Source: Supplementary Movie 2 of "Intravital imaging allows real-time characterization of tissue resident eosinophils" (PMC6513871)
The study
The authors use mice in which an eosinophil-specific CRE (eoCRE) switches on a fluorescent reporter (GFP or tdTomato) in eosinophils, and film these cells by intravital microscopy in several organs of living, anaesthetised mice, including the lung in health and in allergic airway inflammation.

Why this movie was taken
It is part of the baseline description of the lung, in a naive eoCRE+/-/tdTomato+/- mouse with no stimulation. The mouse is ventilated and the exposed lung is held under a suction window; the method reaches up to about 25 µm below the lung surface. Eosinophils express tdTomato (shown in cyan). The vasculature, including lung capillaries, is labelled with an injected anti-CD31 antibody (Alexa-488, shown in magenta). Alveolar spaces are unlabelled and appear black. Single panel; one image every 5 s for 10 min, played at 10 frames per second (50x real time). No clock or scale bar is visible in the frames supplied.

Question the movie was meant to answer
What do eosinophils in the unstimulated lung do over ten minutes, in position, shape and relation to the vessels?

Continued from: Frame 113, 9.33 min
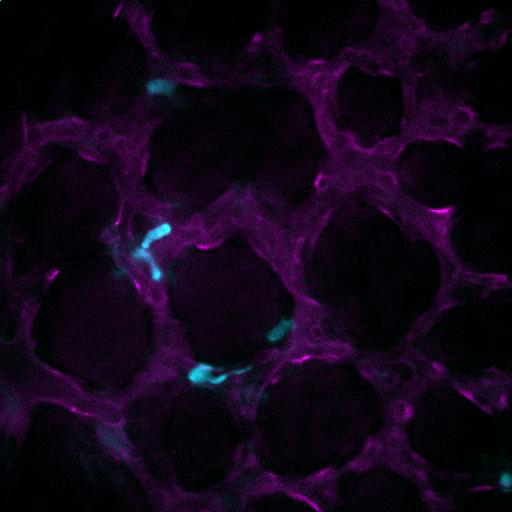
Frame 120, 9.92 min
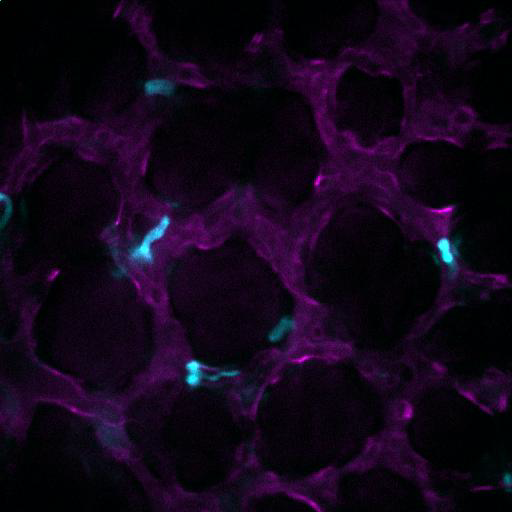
Blood is probably still delivering eosinophils to the resting septa as the movie ends. The far wall of the large alveolus is empty at 9.83 min, but holds a bright, two-lobed cell 5 s later. A hollow, curved profile appears at the opposite edge of view in the same interval, perhaps a cell bent through a capillary loop or smeared by moving during the scan. How long either will stay is unknown.

The eosinophil in the descending septum shortens gradually from about 9.67 min, and by 9.83 min it is gathered against the tapered end of the formerly hooked cell as a broad foot. Its tdTomato signal is not lost as its arm shortens, so it has contracted rather than left. It arrived suddenly and was at first separated from its neighbour by a clear gap, so two touching or overlapping cells remain the likelier reading than one cell withdrawing a process, although no boundary is now resolved.

The tailed cell continues retracting its thread as its body becomes two-lobed, with strands joining both lobes, perhaps because it straddles a capillary branch. The dim wall cells and the deep cell in the wide channel stay put, so long residence, slow reshaping and intermittent rapid transit coexist.

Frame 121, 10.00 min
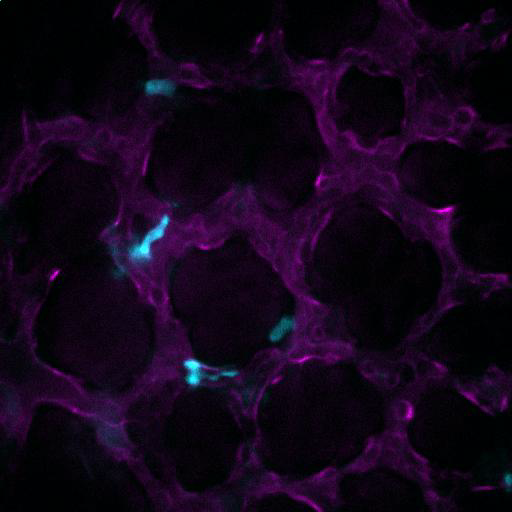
Both eosinophils that had just appeared are already gone, so they were passing through the resting septa rather than settling there. The two-lobed cell on the far wall of the large alveolus was absent at 9.83 min, sharp at 9.92 min and missing at 10.00 min, so its stop lasted less than about 10 s. The CD31-labelled wall it occupied remains in focus. Blood has probably swept it on, although a vessel leading below the plane would look the same. The hollow profile at the opposite edge also vanishes, which fits a cell caught in motion better than one lodged in a capillary loop.

The formerly hooked cell, the tailed cell with its strands and the dim wall cells keep their places and nearly their shapes. Neighbouring eosinophils thus differ in residence from seconds to the full ten minutes. Adhesion, lumen width or a position in tissue outside the vessels could each explain the long stays; CD31 labelling in this single plane cannot decide.

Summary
Eosinophils in the resting septa stay for anything from seconds to the full ten minutes. About eight are present at the start, mostly on or beside CD31-labelled septa. New cells appear within single 5 s intervals (0.08, 0.75, 3.42, 9.92 min), and many vanish within a minute, probably carried by blood through capillaries too narrow to pass without deformation. Not all newcomers leave: two halt side by side at the edge of view by 1.33 min; one is held until 9.08 min and its partner to the end. One apparent cell advances in stop-and-go steps, drawing into a dumbbell before jumping (1.58–2.42 min), and is gone by 2.50 min. Traffic is intermittent, with no arrival or departure for nearly a minute before 3.42 min.

Held cells keep reshaping. One hooks, unfolds, raises and withdraws a protrusion (3.08–5.25 min), never shifting more than about half a cell length in that time. Another creeps a little over its starting length in ten minutes, trailing a thread it partly withdraws after about 9 min. A lower pair overlaps, then separates: one cell moves off the septum and is gone by 6.67 min, while a deep signal, probably the other, settles in a wide CD31-rimmed channel by 7.7 min. Two dim wall cells remain throughout. Steady endothelium argues against general focus drift.

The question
Partly answered. Position and shape are clear: unstimulated eosinophils are neither uniformly static nor uniformly mobile. Two dim cells stay for ten minutes (0.00 and 10.00 min), others creep and reshape (0.00, 3.08, 6.50, 10.00 min), and others come and go abruptly (0.00–0.17, 1.58–1.67, 9.83–10.00 min). Brief and long stays are not separate classes of cell, since an arriving cell can become a long-held one and later leave abruptly (1.33–9.17 min). No cluster larger than a pair builds up.

Their relation to vessels is only partly resolved. Many cells follow CD31-labelled septa, and jumps along them are too fast for crawling, suggesting intravascular transport. Overlap with CD31 varies: the hooked cell lies wholly over labelled septum, the tailed cell about half, and one dim wall cell hardly at all. A cell over unlabelled airspace later appears to re-enter the septum (1.58–2.08 min), so lack of overlap does not prove a position outside vessels. Lumens are rarely visible, identities across jumps are inferred, and the movie shows one field in one ventilated animal, without an inflamed comparison.

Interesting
1. One eosinophil trails a thin thread back toward its starting site (6.50 min), and its far end later retreats. This suggests an adherent or trapped rear that eventually lets go. The thread is clear; its cause is uncertain. Integrin blockade, with z-stacks and a plasma dye, would separate adhesion from trapping.

2. Successive eosinophils seem to use the same septal routes (0.75–1.33 min; 2.08–2.42 and 3.42–3.75 min), and slow lengthening can precede a jump (1.58, 6.50, 9.08 min). Narrow segments may meter traffic; in other work, mouse lung capillaries under 5 µm wide force neutrophils to deform and slow [PMC12126238]. I am moderately confident, since identities are inferred and suction or ventilation could alter flow. Faster volumetric imaging with plasma dye and photoconverted cells would test this, as would varying suction.

3. The two dim wall cells barely change while their neighbours move. They may be tissue residents, or cells adhering in capillaries; their dimness may only reflect depth. Confidence is low. Intravenous anti-CD45 or Siglec-F would distinguish blood-exposed from tissue cells, and longer imaging would measure residence.

